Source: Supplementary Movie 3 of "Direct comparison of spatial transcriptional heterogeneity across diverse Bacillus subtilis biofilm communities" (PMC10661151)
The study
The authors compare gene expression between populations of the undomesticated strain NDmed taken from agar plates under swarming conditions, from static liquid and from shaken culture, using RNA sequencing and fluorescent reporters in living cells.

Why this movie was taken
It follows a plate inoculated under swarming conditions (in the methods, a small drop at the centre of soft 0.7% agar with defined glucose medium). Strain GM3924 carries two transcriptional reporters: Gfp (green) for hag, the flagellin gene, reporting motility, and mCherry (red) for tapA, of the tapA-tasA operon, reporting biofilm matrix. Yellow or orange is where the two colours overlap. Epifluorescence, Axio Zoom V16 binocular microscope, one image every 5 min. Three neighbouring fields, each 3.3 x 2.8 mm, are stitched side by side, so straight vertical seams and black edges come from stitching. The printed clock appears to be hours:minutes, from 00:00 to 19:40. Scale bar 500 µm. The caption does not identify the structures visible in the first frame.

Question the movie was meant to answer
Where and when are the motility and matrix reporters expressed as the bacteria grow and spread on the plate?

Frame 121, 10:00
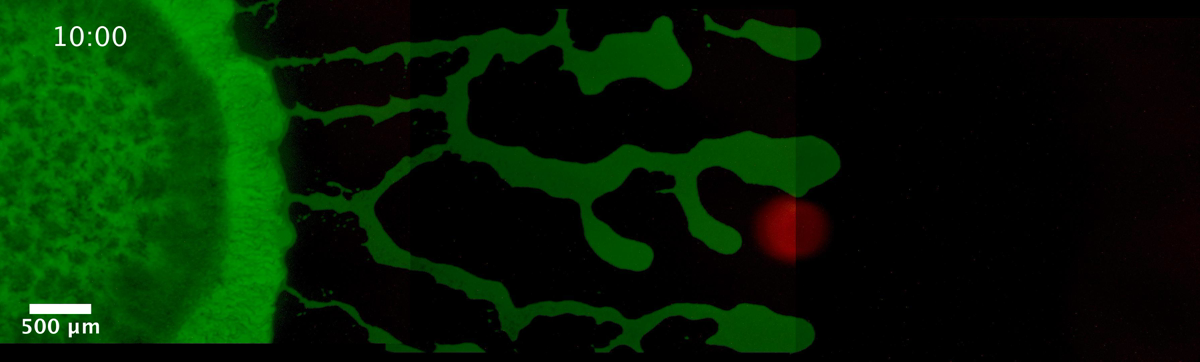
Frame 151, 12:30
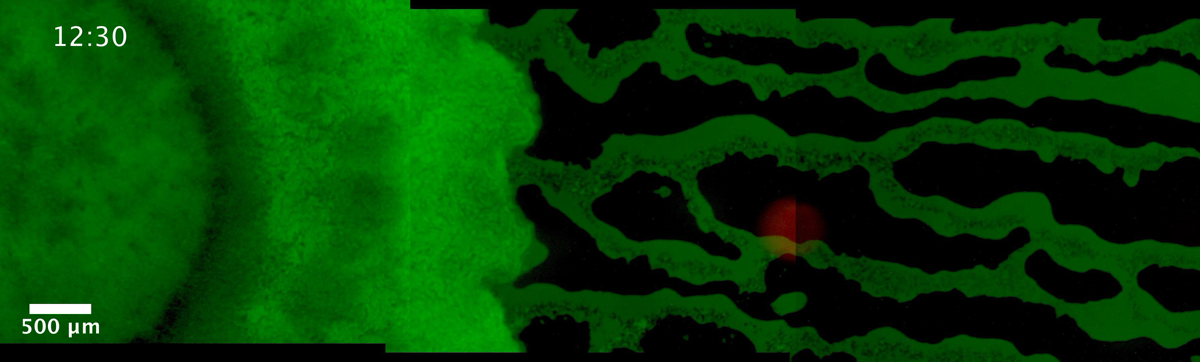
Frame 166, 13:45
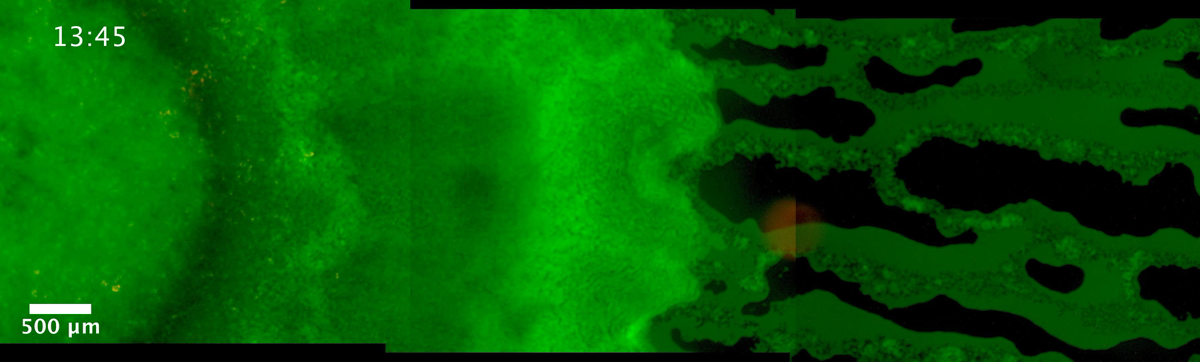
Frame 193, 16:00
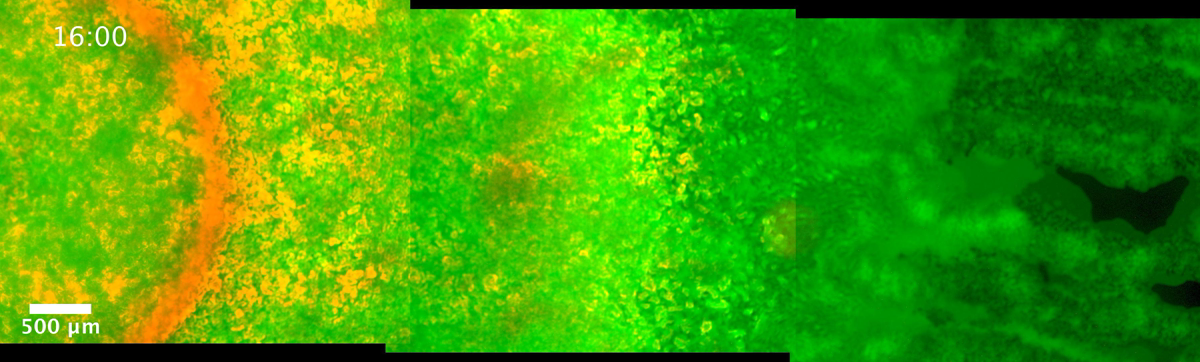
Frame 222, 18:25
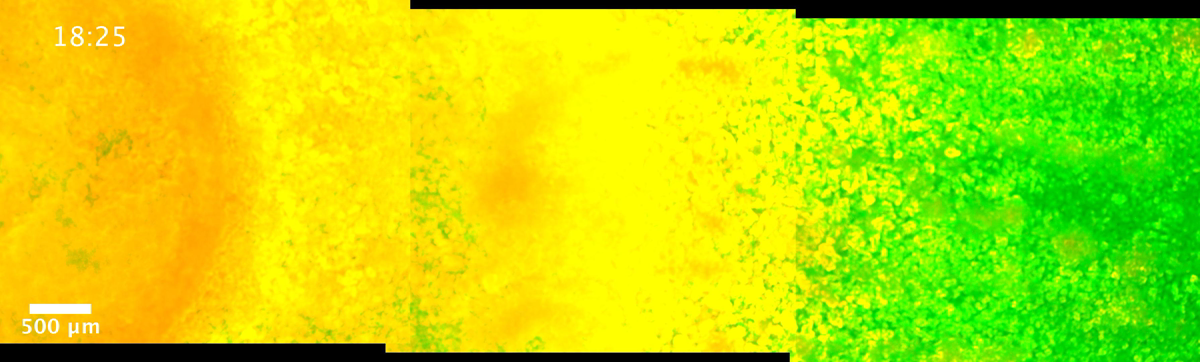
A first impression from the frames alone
The hag-bright crest slows and freezes while the band's outer edge keeps advancing, leaving a lasting border between smooth lawn and separate clumps. Seen: the brightest zone moves at roughly 0.8 mm/h from 12:20 to 14:00, then roughly 0.4 mm/h to 15:10, and barely moves afterward, although the front beyond it continues. From about 15:10 this place separates an inner continuous lawn from an outer zone of isolated curled clumps with darker gaps, and the contrast is still visible at 16:50. Inference: the supply of mobile cells from behind may have been cut off when the inner population settled, so cells farther out formed a thinner, clumping layer. The stop follows the first tapA signal (13:05) and comes within about half an hour to an hour of tapA reaching this radius. Falling water or nutrient supply could cause both.

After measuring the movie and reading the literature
A standstill sweeps outward through a swarming colony
In one spreading Bacillus subtilis colony, filmed in two kinds of light, a standstill of the fine pattern swept outward from the centre and reached the bright ridge of the moving band at about the time that ridge stopped, while the outer edge kept advancing; whether the one caused the other is untested.

What is missing comes first: no mutant, cell-level or thickness test exists here, so cause is untested; and the sharp timing below comes from one colony filmed in two modalities.

As this swarm spreads, thin dendrites run ahead and a dense, motility-reporter-bright band follows. The first reader saw its brightest ridge slow and stop. Pixels confirm it in 5 of 5 strips: 0.79 mm/h until about 14:20, then near 3.2 mm beyond the rim, with small late drift or jumps, while the outer edge continues at about 1 mm/h. The stop is earlier than the reported 15:10.

I asked whether the fine pattern at each radius persists. In the moving band it is replaced within 10 min. It then freezes, starting around the inoculum at about 13:25 and sweeping 3 mm outward in roughly an hour, across a stitching seam, in fluorescence and in relief contrast. It reaches the ridge at about 14:15-14:45, as the ridge stops. The brightness profile is then locked (r=0.99 over 30 min).

So 'the inner population settled' is supported as loss of pattern motion. 'Supply was cut off' is not separated from simple overtaking. Some evidence is against tight coupling: the ridge slows a little before local arrest is complete. In the only other colony (Movie 1) all 8 sectors slow and 6 of 8 hold position, but slowing begins about two hours before a coarse arrest measure reaches the ridge.

Nor is the role of matrix settled. In Movie 3 thresholded tapA follows arrest by 10-50 min inside the border, yet the first reader saw specks before arrest, and in Movie 1 tapA rises before the coarse arrest. mCherry delay also blurs the order. Oxygen, nutrient or water shortage could drive both.

The border is real in transmitted light. 'Smooth lawn versus clumps' is overstated: clumps lie on both sides, and some inner smoothness begins at a tile seam.

The paper uses these movies as visual context; in the text, figures and supplements opened it plots no crest, motion or border. The nearest opened paper already describes a nonmotile multilayered centre lagging a motile front; multilayering spreading from the dendrite base is also known. This is a new case of a known kind. What is left as new is the timed arrest front meeting the ridge. The decisive test is high-speed imaging of the same radii in replicate wild-type, matrix-null and sinI colonies.

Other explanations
1) Matrix induction causes the arrest: 0.35. For: tapA also starts near the rim and moves outward; the first reader saw specks at 13:05, before the 13:25 arrest; in Movie 1 central tapA rises from f168-180 (24 to 42 units), before its coarse arrest reaches 0.9 at f186-198. Against: in Movie 3 thresholded tapA follows arrest by about 10-50 min at each radius inside the border. mCherry maturation, threshold, tile differences and the unseen eps operon leave the order open.
2) Crowding, oxygen, nutrient or water limitation arrests cells and induces matrix in parallel: 0.45. For: the front outruns the crest in the dense layer and slows beyond it. Against: none of these was measured. Compatible with the main explanation.
3) In-place growth alone makes a peak that merely stops: 0.15. For: later brightening is in place; early slowing precedes full arrest. Against: simultaneous loss of pattern motion in Movies 3 and 2.
4) Stitching, illumination or focus artefact: 0.05 for the crest stop. The border is near the middle of tile 2 and seam steps are mostly 4-12%, up to about 24%; the texture drop near x=384-410 coincides with a seam, so some inner smoothness may be focus. The border is also in relief contrast, and the slowing is in unstitched Movie 1.

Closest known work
Nearest: PMC9200279 (opened, passages): B. subtilis swarm-to-biofilm transition. The centre is a nonmotile multilayer that grows radially more slowly than the front; matrix producers nucleate stationary aggregates. Same: arrest behind a moving front. Left as new: a timed millimetre-scale arrest front reaching a hag-bright crest as it stops, in one dendritic colony; not in the passages read.
PMC10686836 (opened, passages): space-time maps of nonmotile fraction, speed, density and matrix genes; late centre nonmotile, front motile. Differs: LB swarm, no frozen crest in passages read.
PMC7963483 (opened, passages): kanamycin or a barrier halts a swarm; multilayer islands, tapA, wrinkles. Differs: imposed stress.
PMC5296600 (opened, passages): B-medium dendrites; stem cells largely immobile, multilayering starts at the base and spreads outward. Same medium and morphology. Differs: earlier stage, dense band not tracked.
PMC6491038 (search opening only): theory of swarm and biofilm spreading.
PMC6299137 (search opening only): motile/immotile interfaces in Serratia swarms, light-imposed.

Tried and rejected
Stitching or illumination artefact for the crest stop. Frame repeats. Offset between Movies 2 and 3: Movie 2's printed clock jumps from 13:15 at frame 160 to 13:30 at frame 161, but motion maps match best at offset 0 in 11 of 13 tests and within 1 frame in the other 2, so comparison is by frame number. Arrest timing inside the inoculum in fluorescence is unreliable (static background keeps correlation high); beyond about 6 mm it is unreliable in both modalities (dendrite edges already static). Grain width did not mark the border: relief 13.4 µm inside, 14.5 µm outside; green 31 µm inside, 27.5 µm outside (f190). Movie 1 as a test of sharp arrest timing: too coarse, and taken at face value it disagrees. Tests that could not be run: mutants, cell-level motion, layer height.

